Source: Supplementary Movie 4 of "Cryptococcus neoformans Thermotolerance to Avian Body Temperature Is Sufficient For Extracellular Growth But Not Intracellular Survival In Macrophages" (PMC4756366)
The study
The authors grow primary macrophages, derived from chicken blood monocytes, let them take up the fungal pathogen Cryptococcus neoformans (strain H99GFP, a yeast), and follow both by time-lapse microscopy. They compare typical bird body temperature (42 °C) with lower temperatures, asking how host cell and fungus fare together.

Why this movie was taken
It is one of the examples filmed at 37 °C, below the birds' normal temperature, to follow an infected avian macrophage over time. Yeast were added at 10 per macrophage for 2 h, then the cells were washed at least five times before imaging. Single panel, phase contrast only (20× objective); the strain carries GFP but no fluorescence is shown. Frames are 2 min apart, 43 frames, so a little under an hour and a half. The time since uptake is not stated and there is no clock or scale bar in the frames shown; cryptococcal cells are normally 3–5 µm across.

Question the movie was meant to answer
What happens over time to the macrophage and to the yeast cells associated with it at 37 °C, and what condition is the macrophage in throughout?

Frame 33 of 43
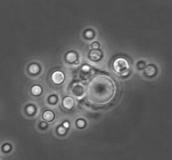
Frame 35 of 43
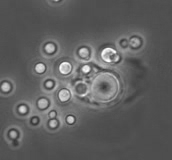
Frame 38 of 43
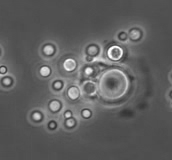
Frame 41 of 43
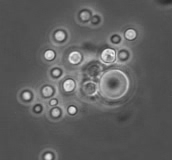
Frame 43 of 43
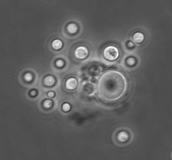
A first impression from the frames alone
The outside yeasts move as a linked sheet: they travel with the crawling host, then turn together around it. Seen: in frames 33-38 the host advances and many trailing yeasts shift with it by a similar distance. In 38-43 the group beside the cell body keeps its relative positions while turning around a nearly still host, in the same sense as the ruffle series of 35-43. Other yeast groups cross the field within one or two frames. Inference: these yeasts may sit on a wide invisible lamella, or in a shared polysaccharide gel left by the release, and be dragged by actin flow. Released cells in biofilm-like clusters have been reported after extrusion from mouse macrophages. Against the link to ruffles, the array does not turn clearly during the first ruffle series; swirling fluid also fits.

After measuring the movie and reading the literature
Expelled yeasts stay grouped beside their former host
In one movie, ten yeasts beside a bird macrophage that had just expelled its fungal cells turned together almost as one piece, and four of them kept their spacing for about an hour or more, although what holds them is not visible.

The deciding tests cannot be run on these files: there are no beads, stain or flow, and this movie has no mark on the glass. What follows is motion in one host cell.

A bird macrophage empties itself of yeasts in the first frames and stays active. The first reader saw the outside yeasts move as one, following the host and then turning with its ruffles. Moving as one is mostly right; the link to ruffles is not shown.

From frame 38 to 43, ten of ten tracked yeasts turn together by 34.6 degrees. One rigid motion leaves 2.7 px of error against 17.5 px for shift alone, while the host hardly moves. From 34 to 38 array and host both advance about 10 px. Over a longer time, four of four yeasts keep their spacing to about 1 px in 30 usable frames of 32, with identity supported by brightness.

Several measurements narrow this. The group is not rigid: all ten shift relative to each other by 2-6 px in 41-42. The 33-34 step fits poorly, perhaps through a swapped yeast. One of the four drifts 14 px relative to the host while two others keep their distance. Frame-by-frame correlation with the host is weak, 0.32 and 0.44. A pair at the upper edge leaves. Three upper-right yeasts do not share the turn.

Nor is the turn special. The four yeasts rock both ways, 9 of 29 steps counter-clockwise, and swing against the ruffle in 37-38. A run as large as 38-43 arises in 29% of shuffles. Yet 20 of 29 steps are clockwise, the ruffle's sense, so some lamellar drag is not excluded.

The cause is inferred. Wide, apparently empty gaps suggest touching capsules or released polysaccharide; Fig. 2d shows that the yeasts bear capsule, but not at this stage. A passing group without a host kept its shape, but flow alone explains its first step nearly as well. I give the gel-linked raft 45%, lamellar attachment 25% and fluid on unlinked yeasts 15%.

The paper shows the event in Fig. 4d but discusses only exit and viability; Figs 2 and 3 do not treat it. Biofilm-like microcolonies after antibody-mediated uptake are known. What remains is a description of how such a group moves beside one avian host. No other movie could test it. Fig. 4d also implies 3 min per frame, not 2.

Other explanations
1. Yeasts stuck on a broad faint lamella and moved by actin: about 25%. For: broad lamellae in S1 and Fig. 3b; ruffle seen among the left yeasts at 25-28 by eye; slow co-travel; clockwise excess of 20 in 29 steps, the ruffle's sense. Against: 9 of 29 steps reversed, opposite motion at 37-38, single steps up to 34 deg. Needs membrane stain and a measured ruffle correlation; neither available.
2. Swirling fluid on unlinked yeasts lying on the glass: about 15%. For: passing groups move fast and one keeps shape briefly; slight shear in the array. Against: spacing SD about 1 px over 30 frames while other groups leave. Needs beads or an unlinked-yeast control; not available.
3. Antibody-type agglutination: about 5%. No opsonin in the Methods passages read; chicken serum was in the culture medium.
4. Tracking error: about 7% for 12-33; low for 34-43.
5. Stage or registration jitter: about 3%. It cannot rotate the array relative to the host. A scratch in S1 and S3 moves a median of 1 px per frame, but detection was noisy (95th percentile 14 and 3 px). No substrate mark exists in this movie, so slow drift could add to the shared advance in 34-38.

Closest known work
Nearest opened: PMC5715963, a review citing Alvarez, Saylor and Casadevall 2008 (original not opened): yeasts expelled after antibody-mediated uptake emerge as agglutinated biofilm-like microcolonies, after complement-mediated uptake as dispersed cells. Same: expelled yeasts can stay together. Left as new: only a kinematic description in one avian cell with no opsonin described - fixed wide gaps, rocking, staying beside the host.
PMC1988836 (opened): massive vacuole after extrusion of many yeasts, host still moving. Same event and host state; raft motion not in the passages read.
PMC2670303 (opened): polysaccharide shedding inside human monocytes and extrusion; no raft motion in the passages read.
PMC2920849 (opened): phagosome emptying; no hit on clusters of released yeasts.
PMC5900056, PMC10019626, PMC7482070 (opened): keyword reading gave nothing relevant.
PMC5299216 (search entry only): lamellipodial bead carried by actin, the mechanism of rival 1.

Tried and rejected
Automatic template tracking slipped to neighbours at 41-42 and lost yeasts, including one of the upper pair; hand seeds used instead. Automatic ruffle detection often picked background, so no ruffle-array correlation is claimed. Shuffle test of the 38-43 run was unremarkable. The host-free group as proof of intrinsic cohesion: rejected as strong evidence, because shift alone fits 25-26 nearly as well. Ten-yeast fit 33-34 rejected as unreliable. Phase-correlation of the stage failed on a software argument; scratch tracking replaced it but was noisy.

